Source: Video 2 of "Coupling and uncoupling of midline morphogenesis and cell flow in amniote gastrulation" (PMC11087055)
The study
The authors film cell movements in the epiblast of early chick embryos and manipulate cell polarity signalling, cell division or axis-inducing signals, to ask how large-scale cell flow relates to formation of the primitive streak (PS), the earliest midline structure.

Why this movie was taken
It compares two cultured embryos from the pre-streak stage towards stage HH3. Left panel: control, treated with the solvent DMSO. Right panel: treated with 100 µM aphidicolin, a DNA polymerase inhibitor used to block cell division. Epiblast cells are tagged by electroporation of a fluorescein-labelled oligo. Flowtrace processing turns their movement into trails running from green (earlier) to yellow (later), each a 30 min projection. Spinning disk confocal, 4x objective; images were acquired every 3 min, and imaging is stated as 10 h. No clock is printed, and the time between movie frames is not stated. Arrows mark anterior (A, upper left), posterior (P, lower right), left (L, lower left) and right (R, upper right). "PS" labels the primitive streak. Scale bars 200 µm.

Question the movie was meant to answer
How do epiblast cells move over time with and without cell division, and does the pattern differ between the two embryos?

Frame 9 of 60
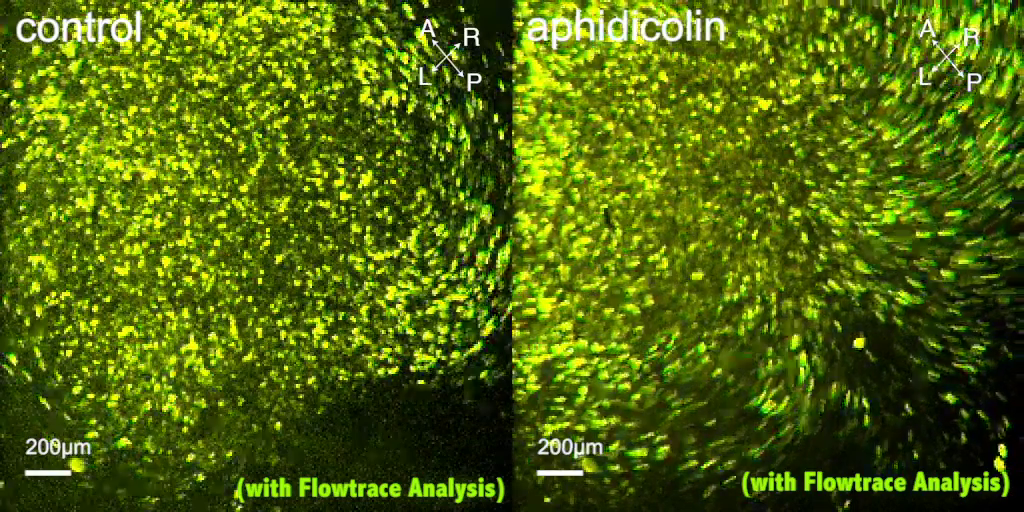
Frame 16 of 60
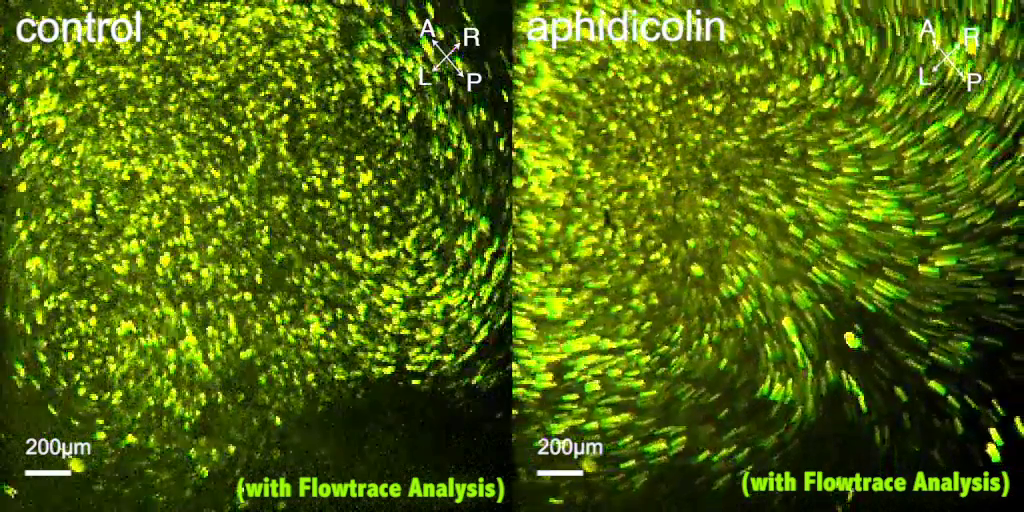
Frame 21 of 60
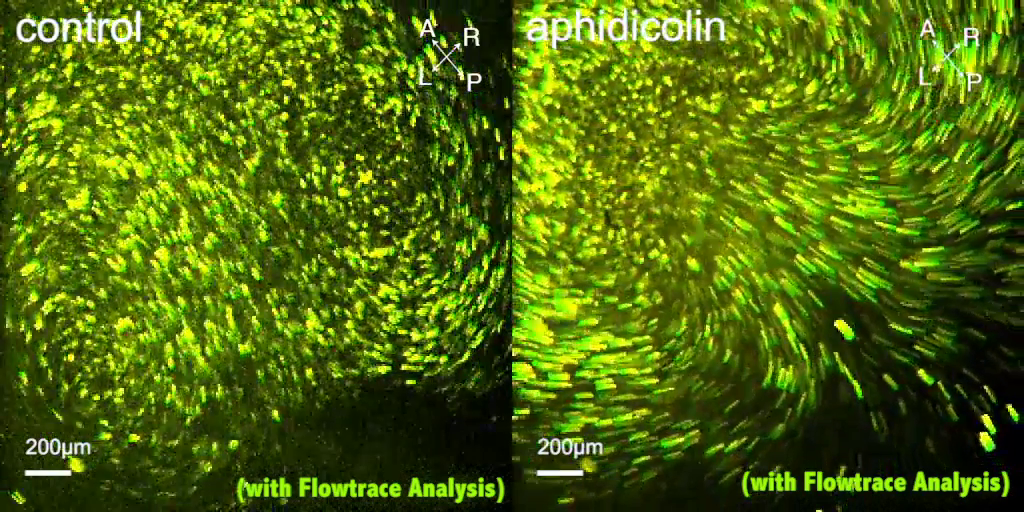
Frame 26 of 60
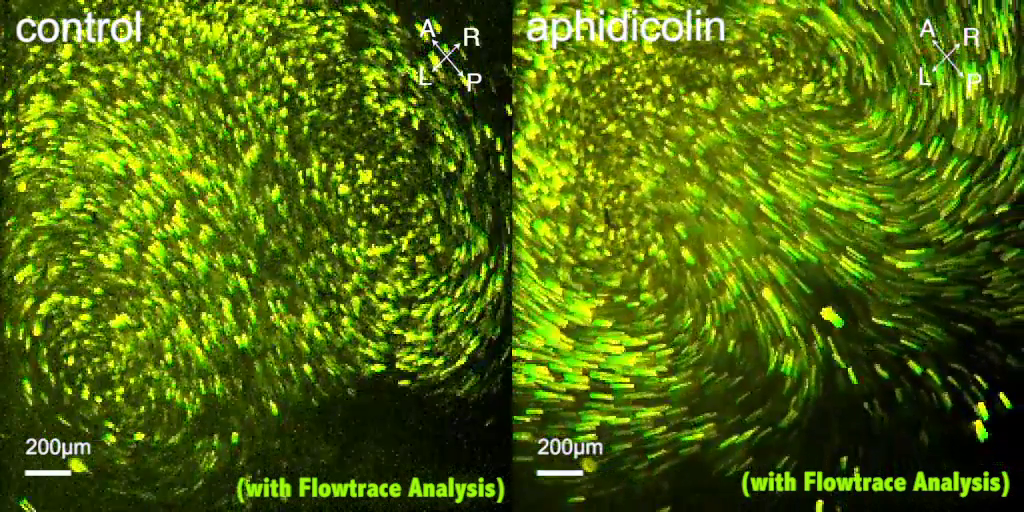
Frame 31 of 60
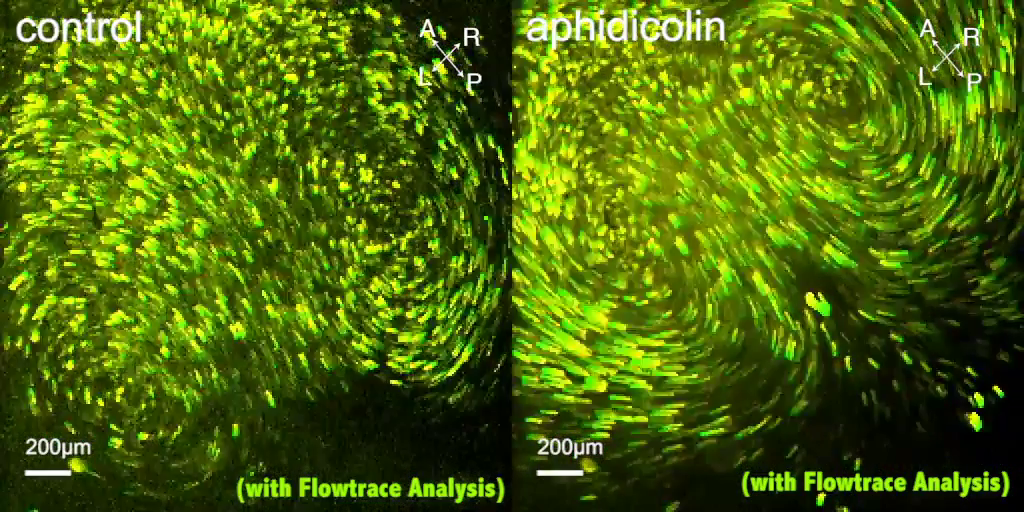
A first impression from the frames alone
Right-sided circulation starts or closes before the left in both embryos. Seen: in the control, right and right-posterior flank cells form aligned curved trails by about frames 4-9, while left-edge cells become clearly mobile only around frames 14-16 and curl around a left core after about frame 21. In the aphidicolin embryo, the right loop is nearly closed by frame 31 and the left only around frame 36. Inference: the two rotations may not start as mirror twins. The right side may lead before any node is present, whether or not cells divide. Alternatives: the left-posterior control tissue is poorly tagged, more of one flank may lie in the field, and there is one embryo per condition.

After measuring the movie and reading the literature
Right swirl leads in the division-blocked embryo only
In the one chick embryo filmed with cell division blocked, the right-hand swirl of cells formed before the left one, but in the one normal embryo it did not, and the same lab has since published this kind of left-right imbalance.

Before the primitive streak appears, chick epiblast cells circulate in two mirror-image swirls. The first reader proposed that the right swirl starts first in both embryos. Measured flank by flank, this holds in one of the two.

In the embryo with division blocked, the right flank leads. Rotation near the eventual right centre reaches half strength at about frame 10, the left at about frame 19, with or without removal of whole-embryo rotation. That overstates the lag, because left cells already curve the expected way by frames 8-14, away from the later centre. In equal mirror-image areas the median lag is 3 to 5 frames. Moving the assumed midline through 25 positions leaves the right first in 22 to 25. One half-field measure shows only a one-frame gap at 75% strength. After about frame 30 the left is as strong or stronger.

In the control the claim fails. A strip at the right edge shows early curved trails, and measures around the right core put it a frame or so ahead. In equal areas the right is first in only 3 to 6 of 25 placements and the left leads by a median of 2 to 3 frames, with ranges crossing zero. The order is therefore unresolved or left-leaning. The visual impression probably comes from extra right periphery in view and sparse left-posterior labelling.

Four embryos in other movies can be compared. Both Video 1 embryos look right-first. The Video 3 control depends on the measure. The Video 4 aphidicolin embryo starts level or slightly left-first by several of my measures, although the published plot shows the right first.

The source paper plots both sides and draws them as symmetric in its summary; the passages searched do not discuss onset bias. The same group did in PNAS 2025: asymmetry before the node, flow starting on the left in three of four controls and on the right in four of four aphidicolin embryos. The embryo here could be among those, so it may not add a case.

Seen: one transient right lead. Inferred: swirls need not start as mirror twins, and arrest goes with a right bias. Untested: the cause, and whether the drug produces it. Lags stay in frames because the interval is unstated and some frames repeat or jump.

Verdict: half the observation is real, half is probably a framing effect, and the biological point is already in print.

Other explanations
1. Field of view, labelling and mounting (about 25% as main cause in aphidicolin; about 70% for the control impression). For: oblique, unequal fields, fast right periphery and poorly tagged left-posterior tissue in the control (234 L and 318 R grid points). Against, for aphidicolin: R leads in 22 to 25 of 25 mirror-matched placements. Not excluded: tissue outside the frame.
2. Whole-embryo rotation or drift (about 5%). For: net rotation is measurable. Against: removing it leaves the aphidicolin lag. In the control it lowers the residual core difference (0.25 to 0.16). In the Video 3 control it cuts or reverses much of the later right excess.
3. A fixed right-first programme with or without division (about 5-10%). For: 2 of 2 Video 1 embryos. Against: this control and 3 of 4 published controls.
4. Flowtrace or encoding artefact (under 5%): repeated or spliced frames hit both flanks at once.

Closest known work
PMC11831138 (Asai et al., PNAS 2025; opened). Same: lab, polonaise flow, aphidicolin, PIV; left-right asymmetry before the node; side of origin per embryo (controls L, L, L, R; aphidicolin R, R, R, R); an aphidicolin embryo whose flow first starts on the right. Differs: its headline is late right dominance (after about 6 h), and its controls mostly start left, against 'both embryos right-first'. Left as new: only the frame-level lag and left catch-up in this one embryo.
PMC12504268 (opened) and PMC12975908 (opened): reviews citing that asymmetry.
PMC10699781 (not opened; abstract opening only): models flow onset; no side bias in the text shown.

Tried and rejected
Core-centred timing as sole evidence: rejected, as fixed late cores exaggerate the aphidicolin lag. Whole-half speeds: replaced by mirror-matched areas. Single midline: replaced by 25 placements, which left the aphidicolin lead and showed the control order unresolved or left-leaning. Net-rotation removal: no change in aphidicolin. Vg1 embryos: set aside. Video 1 PIV: not run, drawn tracks do not suit it. Frames to minutes: abandoned, as interval is unstated and Methods give 20-40 stacked images per trace against '30 min' in the legend.

